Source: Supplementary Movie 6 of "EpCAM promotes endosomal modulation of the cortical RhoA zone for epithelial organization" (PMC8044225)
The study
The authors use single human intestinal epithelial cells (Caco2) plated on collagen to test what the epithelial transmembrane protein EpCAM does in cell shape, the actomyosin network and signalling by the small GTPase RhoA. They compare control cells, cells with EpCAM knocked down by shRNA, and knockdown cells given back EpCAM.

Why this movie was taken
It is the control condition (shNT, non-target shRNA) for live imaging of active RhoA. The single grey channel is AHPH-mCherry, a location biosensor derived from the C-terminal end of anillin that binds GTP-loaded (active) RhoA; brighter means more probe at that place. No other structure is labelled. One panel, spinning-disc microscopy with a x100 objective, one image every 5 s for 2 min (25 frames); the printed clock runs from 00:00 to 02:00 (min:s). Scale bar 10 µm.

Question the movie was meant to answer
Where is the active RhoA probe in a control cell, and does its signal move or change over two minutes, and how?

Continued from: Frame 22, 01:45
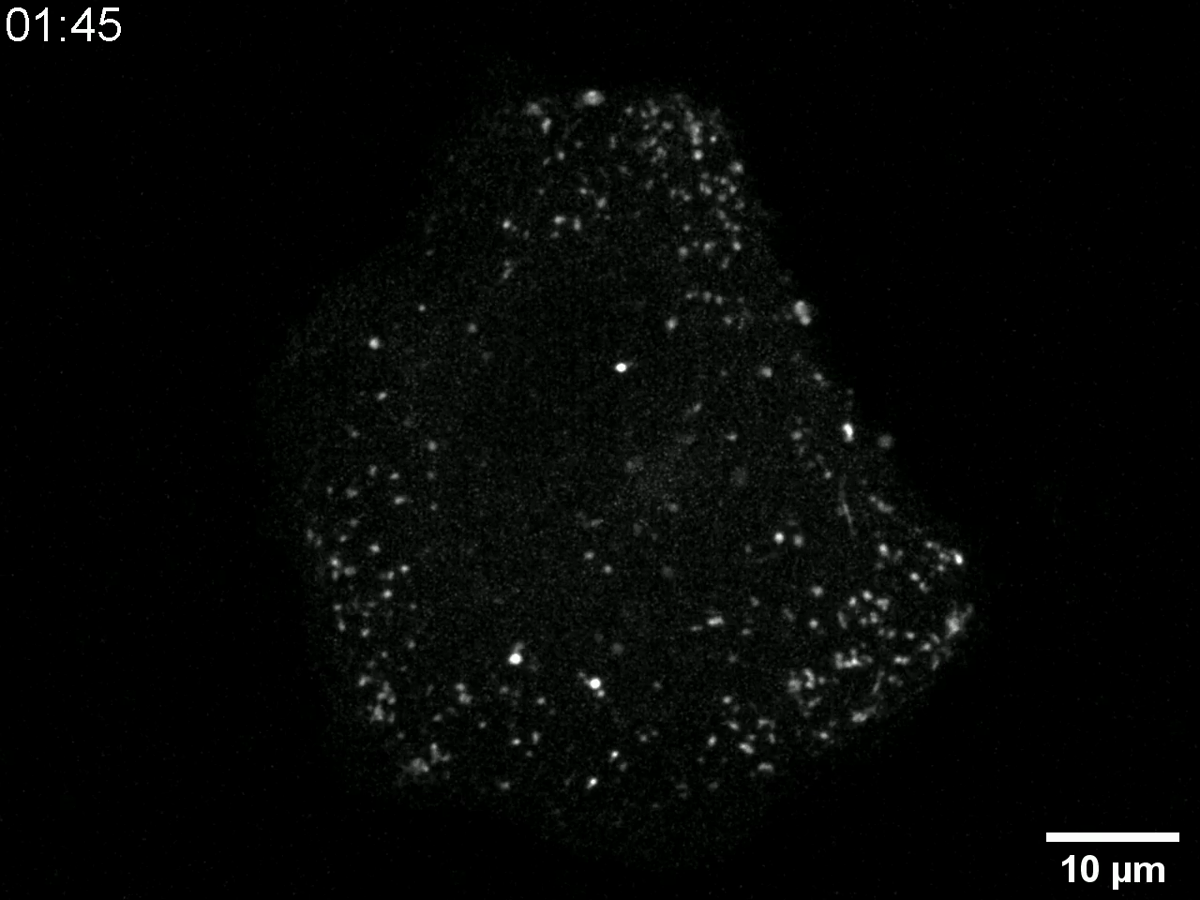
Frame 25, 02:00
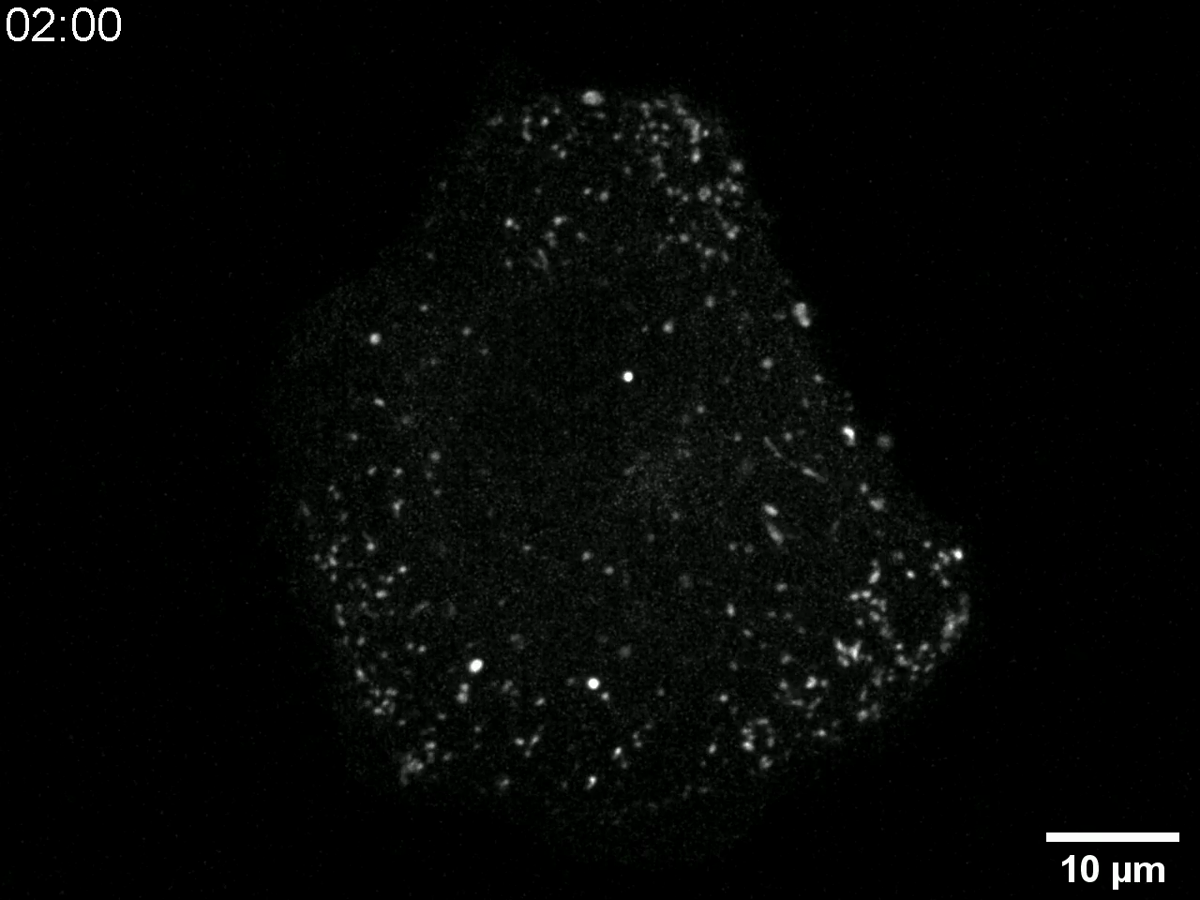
The control cell ends the two minutes still transporting RhoA-probe carriers. One bright basal carrier pauses until 01:50, becomes a streak about 1.7 µm long by 01:55, then compacts and slows, covering about 3 µm away from its stationary neighbour, now about 9 µm off. Fast, directed bouts with pauses again favour motors. The central carrier also moves about 0.9 µm baseward, and has gone nearly 3 µm since the start in small steps.

The flank pair changes shape: the brighter member becomes a curved, roughly 2 µm rod, and two elongated bodies remain at 02:00. The rod may have divided, or the second vesicle may have run alongside, so tubulation or fission is possible again.

Just inside the flank, the faint line breaks into beads along nearly the same path by 01:50, is a line again at 01:55 and fades by 02:00, when a differently oriented, segmented one about 5 µm long appears. A path occupied for 10 s is not one vesicle's motion blur; a membrane tubule, or vesicles following one track, fits better.

Over two minutes, this control cell thus keeps a peripheral RhoA-probe pattern while carriers move within it and collect at the tips of the basal corners. Stationary marginal puncta dim by 20–30%, probably by photobleaching, so slow fading does not show RhoA switching off.

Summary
The small GTPase RhoA, when GTP-bound, drives myosin-II activity and actin assembly, so its location helps set where a cell contracts. In this isolated control Caco2 cell, the active-RhoA probe sits in many discrete puncta, densest about 2–8 µm inside the margin and at the rounded corners, with a faint outer rim and sparse centre. That overall pattern holds from 00:00 to 02:00, and so does the cell outline.

Within it, individual puncta move. At any moment most stay within about 0.3 µm over 5 s, but some run about 2–3 µm in 5 s (00:50, 01:05, 01:40–01:55), toward and away from the margin, and some reverse (01:05–01:30). Short rows form and break up within seconds. This best fits vesicles carried by motors, probably on microtubules, but neither is labelled; purified opposing motors on one vesicle are enough to give runs, pauses and reversals (PMC10662051). Meanwhile probe shifts locally outward: from about 00:25 in one basal corner and 00:45 in the other, it collects at the extreme margin, forming hazy patches by 01:45. Thin lines appear inside one flank late (01:45–02:00), possibly membrane tubules.

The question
The movie answers where and whether the probe moves clearly, but how its activity changes only partly. The probe is in peripheral puncta at every time shown (00:00, 00:30, 01:00, 01:30, 02:00), with a few bright ones farther in. Puncta move by intermittent, often directed runs, best seen at 00:45–00:50, 01:00–01:05 and 01:45–02:00. No cell-wide pulse or wave is apparent. The clearest lasting change is at the two basal corner tips, where marginal signal rises by about 60% and 100% while the zones just inside lose about 40% and 20%; this looks more like redistribution than a net rise. Elsewhere signal fades slowly (stationary marginal puncta lose 20–30%), probably by photobleaching. Some puncta brighten or dim (00:25, 00:45), but focus, fusion and RhoA switching cannot be separated. In the study's companion close-up of a control cell (Supplementary Movie 10, one image per second), an AHPH punctum stays compact as it runs several micrometres to join another, the two part again, and they overlap with EHD1, an endosomal recycling protein; this supports vesicles. Motor use remains inferred, 5 s sampling loses small puncta, the brightest carriers are saturated, and one control cell cannot show what EpCAM does.

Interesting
1. Some large marginal puncta creep steadily, which earlier notes treated as staying put. Two on one flank move about 1.3 µm toward the base over two minutes, one on the opposite flank about 2 µm toward the apex, while one at the apical margin stays within 0.2 µm, excluding stage drift. This could reflect cortical actin flow, perhaps with rotation. Confidence: high for the movement, low for the cause. Test: co-image LifeAct and inhibit myosin II.

2. The lines inside one flank reach about 5 µm by 02:00, and the first follows nearly the same path, partly as beads, from 01:45 to 01:55. They could be tubules carrying active RhoA, or vesicles following one track. Confidence: moderate that they are not one vesicle's motion blur, low for tubules. Test: faster imaging with EHD1, Rab11 and membrane markers, and nocodazole.

3. Probe builds up at the tips of both basal corners as hazy patches, while inside the crowded corner puncta form clusters and arcs around an emptier area (01:30–02:00). Carriers may be delivered to the cortex at these corners, or RhoA may be activated there. Confidence: high for the build-up, low for the cause. Test: TIRF with exocytic and endosomal markers, and a binding-deficient AHPH control.

